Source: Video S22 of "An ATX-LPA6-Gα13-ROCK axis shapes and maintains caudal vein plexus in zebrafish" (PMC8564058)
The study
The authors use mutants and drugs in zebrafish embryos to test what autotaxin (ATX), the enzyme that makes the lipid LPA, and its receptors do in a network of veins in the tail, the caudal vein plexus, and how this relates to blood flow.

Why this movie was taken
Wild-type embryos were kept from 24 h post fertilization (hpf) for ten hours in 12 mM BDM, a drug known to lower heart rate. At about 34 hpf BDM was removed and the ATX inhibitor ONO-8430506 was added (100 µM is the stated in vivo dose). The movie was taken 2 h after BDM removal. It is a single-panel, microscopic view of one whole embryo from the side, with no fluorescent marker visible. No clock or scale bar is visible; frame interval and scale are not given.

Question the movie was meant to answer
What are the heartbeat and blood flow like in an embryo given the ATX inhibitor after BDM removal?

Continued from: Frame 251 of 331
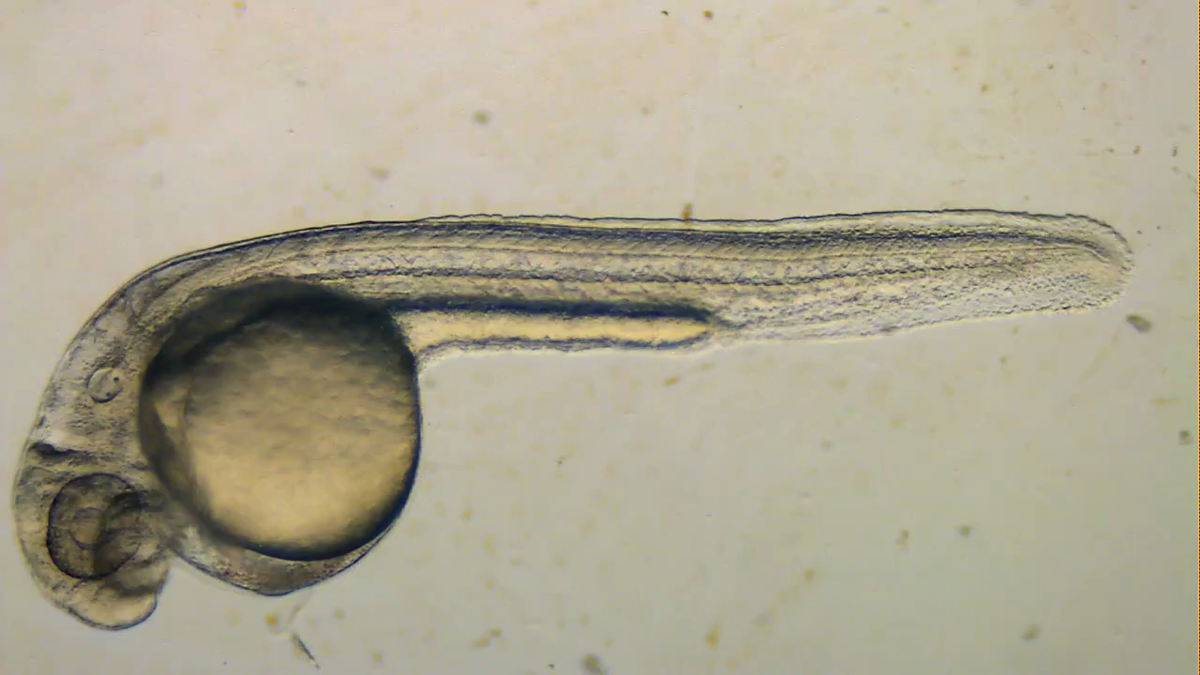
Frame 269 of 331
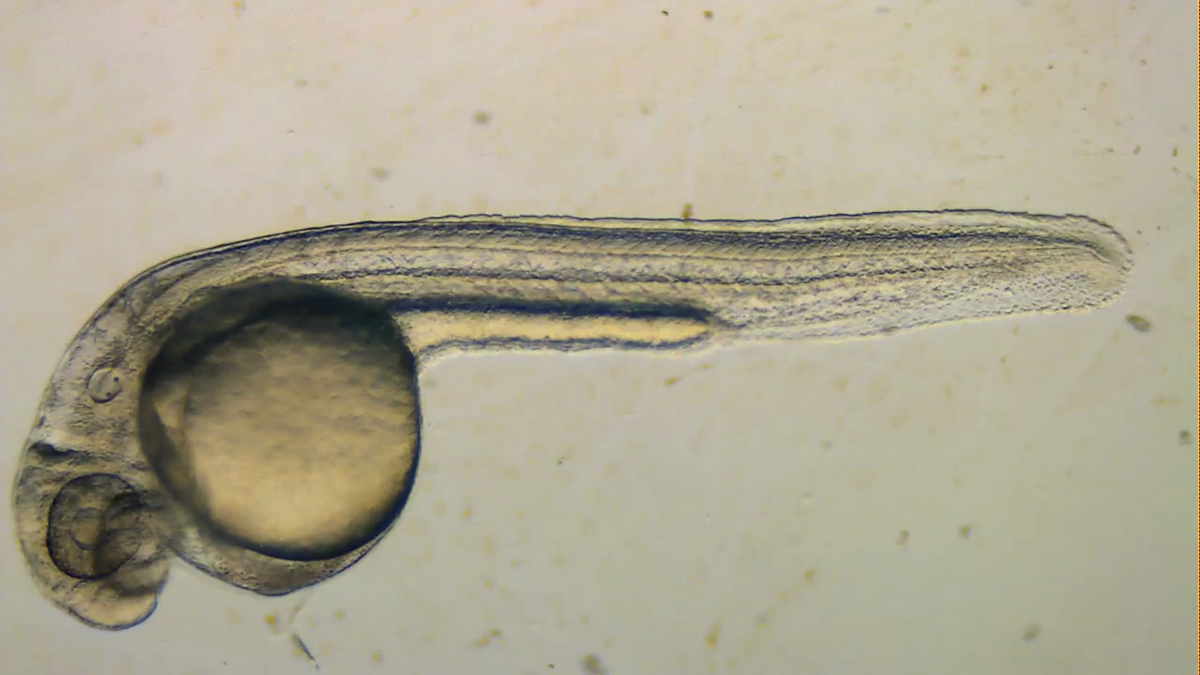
The heart goes through one whole beat: the tissue between eye and yolk is darkest near frame 253, clears, and is darkening again by frame 269. In the caudal vein plexus a crowded column of cells moves headward through the whole beat, and in the tail artery above it a few cells move tailward toward the turning point. Blood is therefore both reaching the tail and leaving it.

Over the side of the yolk, the mottled patches keep their positions and only gain or lose contrast, so they belong to the yolk and its covering cell layers. The common cardinal vein must carry the blood coming from the trunk, but its stream is not visible here: the dense yolk scatters light and could hide a thin layer of pale young red cells. The sac keeps its volume and the muscles rest.

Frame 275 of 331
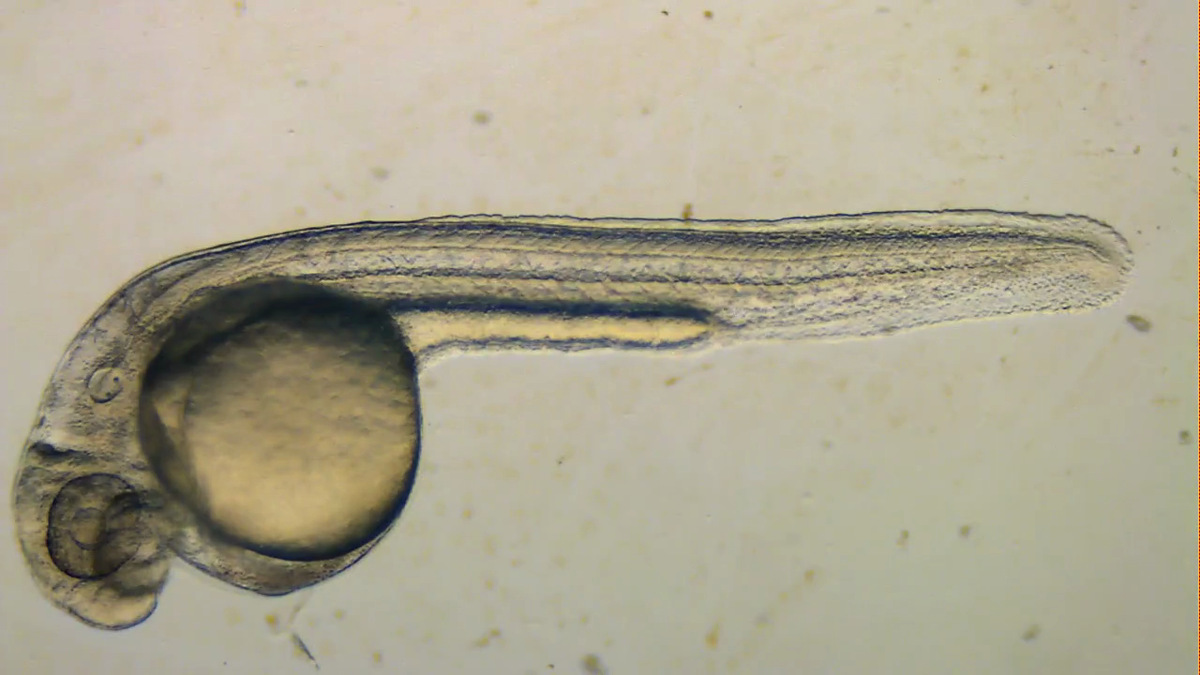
A beat passes through the heart in these six frames: the patch between eye and yolk is darkest at about frames 270–272 and has cleared by frame 275. As it clears, the heart tissue against the yolk brightens, so neighbouring parts of the heart are out of step, as expected of chambers that fill and empty in turn. Six frames are about a third of a beat.

Venous cells in the caudal plexus keep moving headward, covering only a small part of the plexus. The mottled patches over the yolk stay in place, which again fits fixed yolk and covering cells. The sac wall neither bulges nor retracts, and the somites and yolk extension stay in register, so the body muscles are at rest and the motion is that of heart and blood alone.

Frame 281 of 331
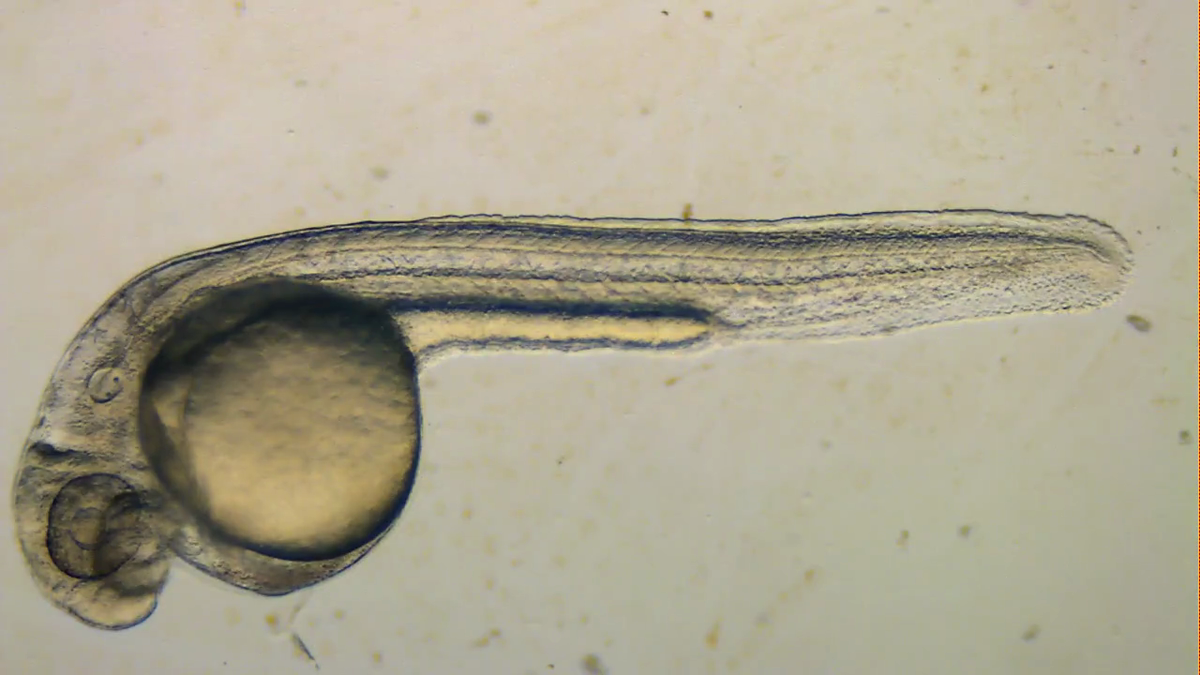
The heart is in the pale part of its cycle between two beats, and venous blood keeps moving without a visible pause. Cells in the caudal plexus slide headward, and faint cells in the posterior cardinal vein of the trunk move the same way. Continued venous movement between beats fits a pulse that has been damped on its way through the vessel bed.

Artery and vein lie close together beneath the notochord and carry blood in opposite directions, but they can be told apart as two thin bands, the artery above and the vein below. Where the anterior trunk meets the yolk, the bands are lost in the dark yolk margin. The small dimples and patches over the yolk stay in place. The sac beneath the yolk keeps its outline and the somites stay in register, so neither pulse nor muscle twitch has moved the body.

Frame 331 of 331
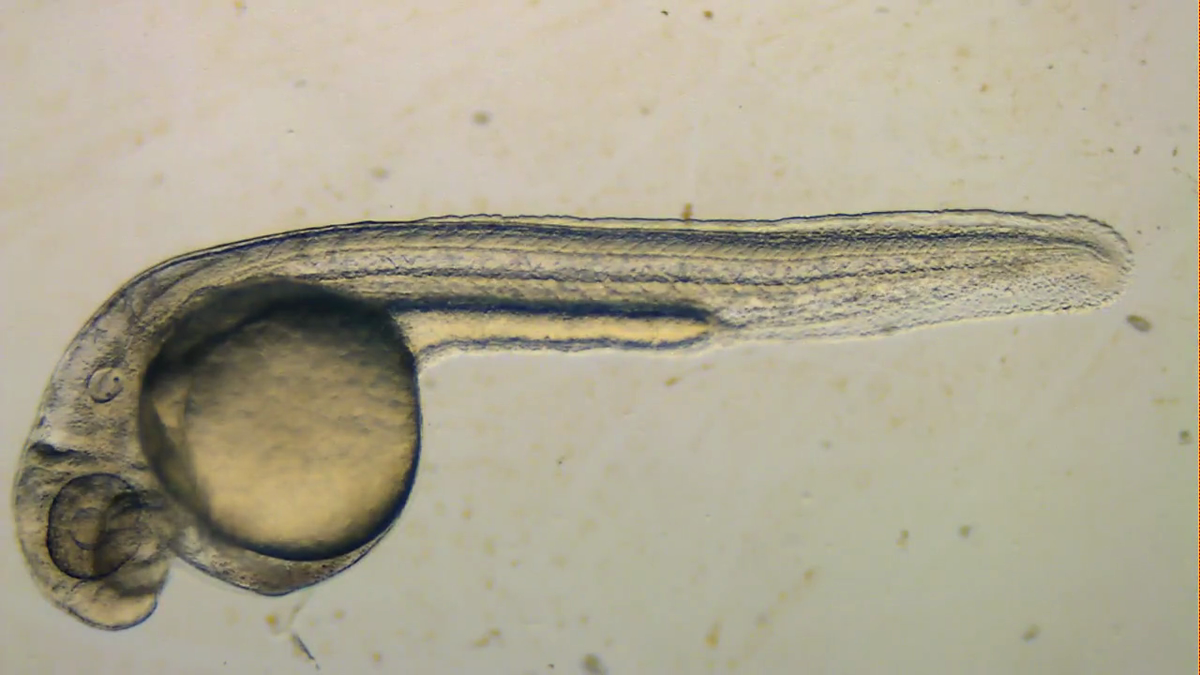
The embryo ends the movie with a regular heartbeat and a working circulation. Three more beats fall near frames 290, 308 and 326. Cells in the dorsal aorta advance tailward in beat-like steps, a dark group in the posterior cardinal vein moves headward, and the caudal venous channel is still carrying cells back. The moving stream turns back about halfway along the tail beyond the yolk extension. In other embryos the distal part of the plexus is still unperfused at 36 hpf (PMC6026200), so this need not be a drug effect.

The patches over the side of the yolk keep their arrangement and vary only in contrast, so they are yolk and covering cells. The sac under the yolk neither fills nor empties overall, and no pericardial swelling appears. With ATX blocked after BDM, this embryo has neither a stopped heart nor gross damage or fluid build-up.

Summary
The circulation of this embryo, about 36 hpf, is working throughout. The heart, between eye and yolk, beats regularly inside a still pericardial sac: about 18 cycles in 331 frames, one every 18 frames, with intervals of 17–19 and none missed. Blood cells move tailward in the dorsal aorta and headward in the caudal vein plexus and posterior cardinal vein, from the first frames to the last. Per beat, cells cover roughly a fifth of the yolk extension's length in the trunk vein, as much or somewhat more in the aorta, and about an eighth in the caudal plexus. Aortic cells surge and nearly stall with each beat; the veins run more evenly. Cells at the front of the sac beneath the yolk rock with the beat and creep toward the heart. The stream crossing the yolk is not visible, and the mottling there is fixed. Muscles rested, and no swelling or opaque tissue appeared.

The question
The movie answers it: about 2 h after BDM removal, with the ATX inhibitor present, the heart beats steadily and blood flows through the trunk and tail in the normal directions. At 25–30 frames per second and real time, neither of which is stated, the rate is roughly 80–100 beats per minute. Other work reports about 94 at 24 hpf and 142 at 48 hpf (PMC8589177), and 76 under 6 mM BDM against 112 without it at 30 hpf (PMC6026200), so this heart may still be somewhat slow. In the companion DMSO film, the heart beats every 13–14 frames and tail blood also returns headward. If both films share a frame rate, the treated heart is about a quarter slower, but one embryo each at unknown temperature cannot show a drug effect. A plexus defect under the inhibitor would be hard to blame on absent flow, though reduced flow is not excluded.

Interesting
1. Aortic cell speed varies with the heart's own period, while the caudal venous stream shows no clear pulse. The beat therefore ejects blood, and the vessel bed probably damps the pulse before the plexus. Confidence is high for the aorta, moderate for damping. High-speed imaging of labelled red cells in aorta and plexus would measure it.

2. The moving stream turns back about halfway along the tail beyond the yolk extension, in both this embryo and the DMSO control. The distal plexus may simply not be perfused yet, as reported at 36 hpf (PMC6026200), or flow there may be too sparse to see. An endothelial reporter with labelled red cells would separate unformed vessels from unperfused ones.

3. Grainy cells linger beneath the yolk while blood in the trunk moves fast. They could be cells pooled during BDM and not yet cleared, or a normal slow margin of the inflow. Confidence is low. Following a red-cell reporter from BDM removal, with and without inhibitor, would test whether clearance is delayed.

